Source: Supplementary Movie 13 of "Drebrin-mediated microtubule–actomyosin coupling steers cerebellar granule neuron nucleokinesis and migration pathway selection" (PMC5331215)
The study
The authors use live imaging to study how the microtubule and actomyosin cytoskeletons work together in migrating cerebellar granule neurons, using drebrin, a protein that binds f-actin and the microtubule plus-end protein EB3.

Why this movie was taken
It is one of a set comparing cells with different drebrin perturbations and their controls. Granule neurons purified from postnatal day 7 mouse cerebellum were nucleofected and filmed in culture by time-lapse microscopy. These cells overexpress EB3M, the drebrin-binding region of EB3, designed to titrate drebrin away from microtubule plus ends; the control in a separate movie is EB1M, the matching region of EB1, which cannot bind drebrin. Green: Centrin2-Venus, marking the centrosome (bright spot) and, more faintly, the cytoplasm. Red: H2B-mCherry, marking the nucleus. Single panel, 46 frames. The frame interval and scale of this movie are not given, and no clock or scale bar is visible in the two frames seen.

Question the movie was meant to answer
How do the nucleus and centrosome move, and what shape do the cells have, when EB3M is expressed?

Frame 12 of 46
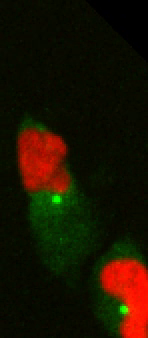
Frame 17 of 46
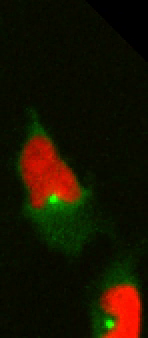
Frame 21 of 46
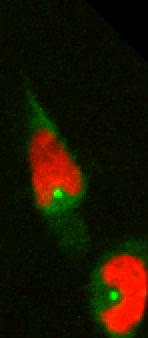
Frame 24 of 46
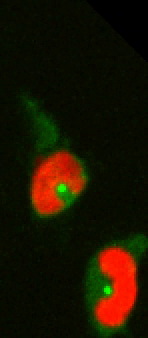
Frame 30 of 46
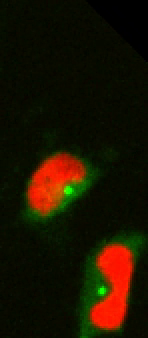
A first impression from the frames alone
The nucleus–centrosome axis makes about a half turn in one direction, and broad protrusion moves round the cell with it. Seen: the notch and centrosome face the broad end (frames 12–17), then the side facing the neighbour (24–30), then the flank (33–36), then away from the neighbour (39–46). Between sampled stages the turn does not visibly reverse. The main sheet or cytoplasmic dome is first at the broad end, then at the flank, then over the final notch. The notch already points roughly to the flank at frame 24, several frames before a clear flank sheet at 33–35, so internal orientation may precede protrusion. Inference: with weakened actin–microtubule coupling the front may precess rather than switch randomly. Alternatively the nucleus, or the whole soma, is simply rolling. The other neuron's early turn runs the opposite way, so field rotation does not explain both.

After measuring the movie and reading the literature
Neuron's internal axis turns half-way, in steps
In one of two filmed nerve cells with a disabled cytoskeletal link, the line from the nucleus to the centrosome swung round by almost half a turn, but in bursts, while the old front collapsed and a new one grew at the side instead of travelling round.

Two limits come first. The event was seen once, in one of two EB3M cells, and the 3D test for rolling and the formal lead/lag test could not be run.

A migrating granule neuron normally keeps its centrosome ahead of its nucleus. In this cell the centrosome began below the nucleus and ended above it. Tracking confirms a net turn of 140 degrees anticlockwise from frame 12 to 46. It is not steady: a clockwise drift to frame 19, a jump at 22-24, a plateau of about ten minutes, 108 degrees between frames 29 and 37, then a second plateau. Before frame 12 the axis swung both ways.

The nucleus lagged. Registration of the H2B pattern, checked on synthetic rotations, gives 5-16 degrees of nuclear turn at frames 24-33 while the centrosome angle changed by 38. The nucleus then turned in plane by 50-80 degrees at 36-43. The direct and summed estimates differ, and the direct match over that interval is weak. From 24 to 46 the nucleus made about 80 of the centrosome's 114 degrees. Late rolling is disfavoured; at the abrupt shape change of 22-24 it remains open. Part of the apparent turn is the nucleus moving past the centrosome.

The front did not travel round with the axis. The lower lamella collapsed, the process at the opposite pole enlarged, and a new sheet appeared on the right at about frame 30. It lay ahead of the centrosome at 29-33, level at 34-35 and behind afterwards. The axis had, however, already shifted about 40 degrees toward that flank by frame 24, so the first reader's remark that internal orientation partly came first stands for that step. Neither leads consistently. Replacement of the front fits better than precession.

Nothing ties this to EB3M. The neighbour turned the other way early on. None of five other movies shows an equally clear half turn, but the Siah2 track is uncertain, LacZ was judged by eye, and one EB1M control gives a large angular range that cannot be interpreted because its centrosome overlies the nucleus.

The paper has this very cell: Fig. 5d's seven centrosome positions fit my track with 1.2 pixel rms. The authors call the motion randomized and, in what I read, do not analyse the relative angle. Frequent nuclear rotation in migrating granule cells, and its dependence on Nesprin-2, is published. What remains is an ordering of known behaviours, seen once; cause and mechanism are untested.

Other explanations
1. Precession of the front (first reader), about 7%. For: net +140; the axis shifted toward the flank about 6 frames before the sheet; the outer sheet's median angle rises at 36-44. Against: the front collapsed, the opposite pole enlarged and a new sheet arose; the sheet is ahead of the centrosome at 29-33; the edge-free ring angle does not keep rising.
2. Out-of-plane rolling as main cause, about 10%. For: one view, and an abrupt shape change at 22-24. Against: at 36-39 the texture matches at +60 (r 0.68) far better than unrotated (0.26). The 36-43 match is weaker (0.62 against 0.57 at another angle), so rolling is disfavoured late and open at 22-24. A 3D test cannot be run.
3. Nuclear reshaping moves the centroid: a contributor, perhaps a third of the 34-37 rise (rough judgement). For: the nucleus moves past the centrosome. Against: the centrosome also moves and the texture turns.
4. Field rotation or drift, under 2%: the black corner is fixed and the neighbour turns oppositely early on.
5. Contact with the neighbour as trigger, about 15%, compatible with the best explanation, untested.

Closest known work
Nearest opened: PMC11310688 (relevant passages): granule-cell nuclear rotation counted (episodes over 10 deg), decreased in Nesprin-2 mutants; cites Wu et al. 2018 for kinesin-1-driven rotation. Same: granule-cell nuclei rotate in culture. Differs: no EB3M; no link to front switching seen in the passages read.
PMC7080992 (opened at 'rotat'): the nucleus 'undergoes frequent rotation' during granule-cell migration (Wu et al. 2018, itself not found in the search).
PMC5331215 (opened): same cell, same positions, called randomized; relative turning not analysed.
PMC4289176 (opened, keyword passages): leading-process actomyosin positions organelles; no rotation passage found.
PMC9179490, PMC4522564, PMC12582641: listings only, not opened; background.
Left as new: only the order of centrosome shift, new sheet and nuclear turn in one cell.

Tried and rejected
Notch angle from hull deficit: unreliable before about frame 15. Intensity-weighted cytoplasm centroid: rejected for lead/lag because the old process and nuclear exclusion bias it; replaced by polar kymograph and sheet angle (25, 29). Summed texture over all frames: rejected because of failed matches at 12-13 and 23-24; sums are used only from 24 on, beside direct registration, and the two disagree on size (52 against 80 deg at 36-43). A fixed order 'sheet, centrosome, nucleus', in my first draft, is withdrawn: the axis had moved about 40 deg before the sheet. Cross-correlation: not run. Control tracking fails where the centrosome overlies the nucleus (EB1M cell 1) and jumps in shLuc (14, 29).

